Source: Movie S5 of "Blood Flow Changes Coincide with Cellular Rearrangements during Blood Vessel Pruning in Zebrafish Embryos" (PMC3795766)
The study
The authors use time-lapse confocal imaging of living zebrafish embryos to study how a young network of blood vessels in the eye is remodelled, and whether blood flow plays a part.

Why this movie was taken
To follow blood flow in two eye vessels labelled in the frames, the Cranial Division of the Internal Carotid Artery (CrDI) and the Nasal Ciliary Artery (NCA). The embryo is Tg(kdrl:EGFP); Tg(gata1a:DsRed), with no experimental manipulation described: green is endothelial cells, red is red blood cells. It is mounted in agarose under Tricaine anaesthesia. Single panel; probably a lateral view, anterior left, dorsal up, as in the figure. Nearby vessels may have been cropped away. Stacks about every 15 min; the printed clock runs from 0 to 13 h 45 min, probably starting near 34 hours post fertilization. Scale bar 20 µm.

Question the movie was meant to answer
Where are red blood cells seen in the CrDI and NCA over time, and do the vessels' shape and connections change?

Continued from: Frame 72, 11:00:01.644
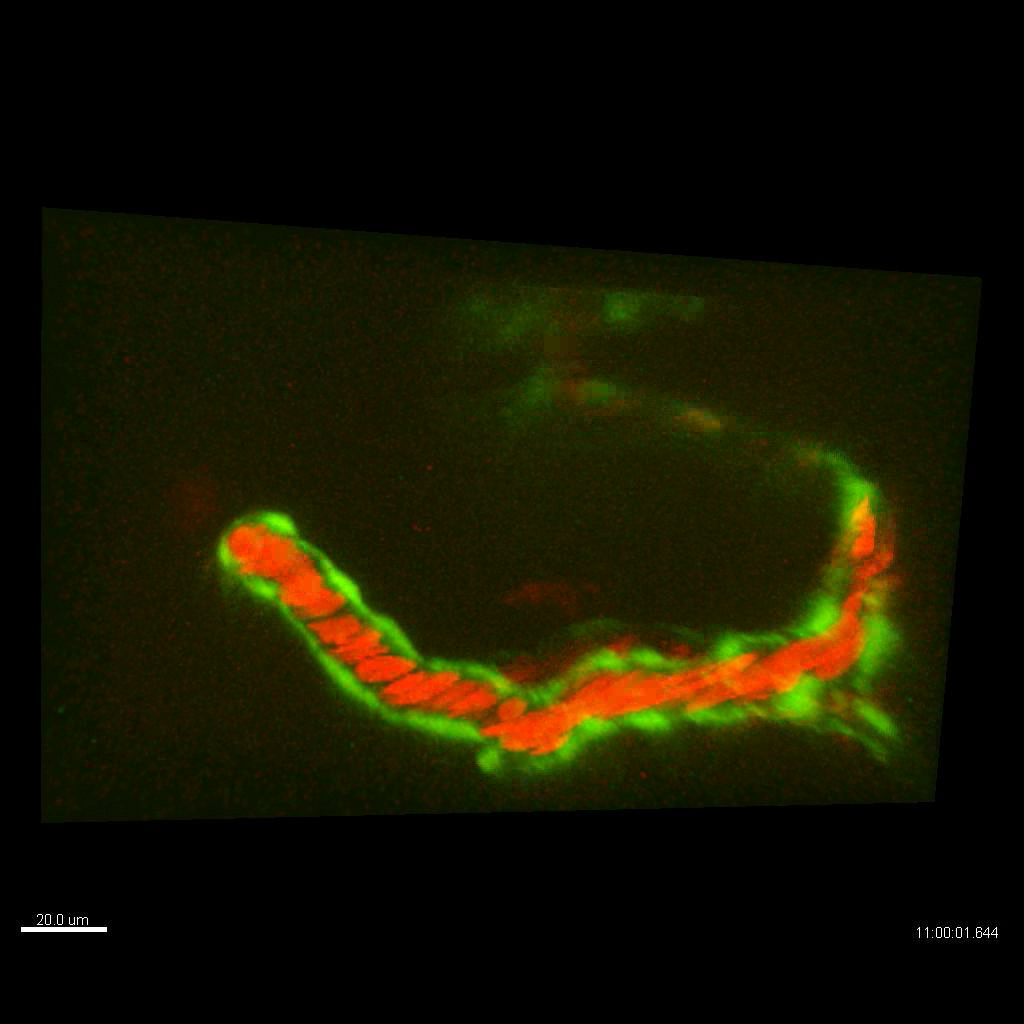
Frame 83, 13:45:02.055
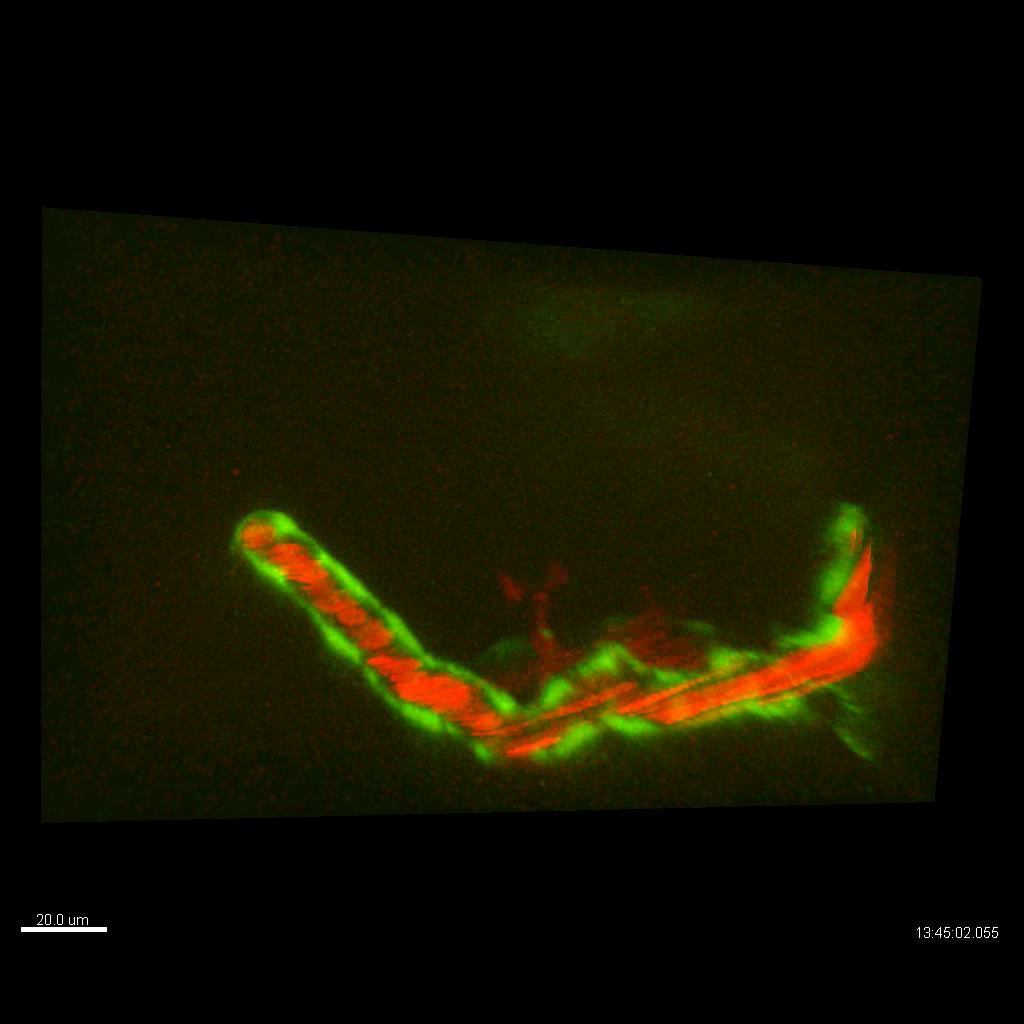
The NCA ends the movie as the one well-perfused route still clearly visible, with the CrDI connection never re-formed. Its endothelium absorbs the last mid-ventral knob into the wall, completing that branch's pruning. Red cells rearrange in every stack, and by 13:45 they form long axial streaks in the posterior half, probably cells moving during the scan, although stretching in a narrow lumen could add to this. The posterior-ventral branch thins and dims without a visible file of red cells, so it may be regressing too.

The dorsal vessels dim almost to background but can still be traced, a little more clearly at 12:45, while the NCA's EGFP falls only slightly; depth is therefore at least part of the cause and their loss is unproven. Red cells still run up the posterior limb, the probable outflow, until it is cut by the edge of the imaged volume.

The faint file of DsRed beside the NCA's dorsal wall, bordered by dim endothelium, recurs through 13:30, which strengthens the reading of a deeper perfused vessel. At 13:45 a separate branched DsRed object near it resembles a macrophage or pigment cell.

Overall, CrDI traffic weakened after NCA perfusion began and before disconnection, consistent with flow-guided pruning, though only correlative.

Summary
Endothelial cells turn a looped eye plexus into one main route. At 0:00 the CrDI is lumenised and carries red cells, while the NCA is mostly solid-looking and only touches the CrDI's side. By about 1:30 the NCA has joined the CrDI; it hollows out and holds two red cells at 2:30. From 2:45 to 3:00 its posterior limb fills, and by 4:00 red cells pack the NCA. Traffic in the CrDI's dorsal arm, already intermittent, becomes sparse from 3:45. A thin DsRed streak still spans its neck at 4:30; a 10 µm gap separates it from the NCA by 5:00, and its stump withdraws dorsally with what looks like a trapped red cell at its tip until 8:15.

The NCA then absorbs its side branches, one by about 8:30 and another by the end, and parallel channels at its posterior corner become one stream at 9:30. The CrDI's ventral part, the known feed of this system (PMC4406013), probably supplies the NCA from below the imaged depth. Flow probably guides the pruning: in other vessels, endothelial cells leave low-flow branches for better-perfused ones (PMC4401640). The dorsal vessels' fading is partly due to depth.

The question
The movie answers the question partly. It clearly shows where red cells are seen: in the CrDI but not clearly in the NCA at 0:00, in both at 2:30, mainly in the NCA at 4:00, and along the NCA thereafter. It also shows the NCA joining the CrDI, becoming a smoother, unbranched tube, and losing its visible link to the CrDI's dorsal arm between 4:30 and 5:00, without re-forming it.

The order (NCA joining, NCA perfusion, weaker CrDI traffic, disconnection) fits flow-guided pruning but does not prove it, in one embryo without manipulation. The authors' Movie S6 adds support: with the NCA removed by laser, the CrDI does not prune. That shows the NCA is needed, though not that flow is the signal. Stacks 15 minutes apart cannot give speed or direction or exclude plasma flow, and the stump's final fate is hidden.

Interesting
1. The central strand lets go of its dorsal filament by about 1:15 and withdraws before red cells enter the NCA. Some pruning, or the retreat of a failed sprout, may need no NCA red-cell flow, although plasma flow could act earlier. I am fairly sure of the order, not the cause. Imaging an injected plasma tracer, and embryos without heartbeat (*tnnt2a* morphants), would test this.

2. Red cells pass on both sides of an endothelial island at the posterior corner, on and off, until the channels become one stream at 9:30. Parallel lumens may fuse by clearing the wall between them, the reverse of intussusceptive splitting, as in another zebrafish plexus (PMC4401649). I am moderately sure, since a projection can overlay vessels. Optical sections with junction and nuclear markers would show whether island cells rearrange or die.

3. Ventral branches without visible through-traffic shorten into the NCA wall, perhaps recycling their cells, yet at 6:15–6:45 the dorsal wall sheds EGFP fragments into a rounded body that also carries DsRed, perhaps a phagocyte. Shortening and shedding are clear; cell fate is a guess. Photoconverting single branch cells, with death and macrophage reporters, would distinguish migration from death.

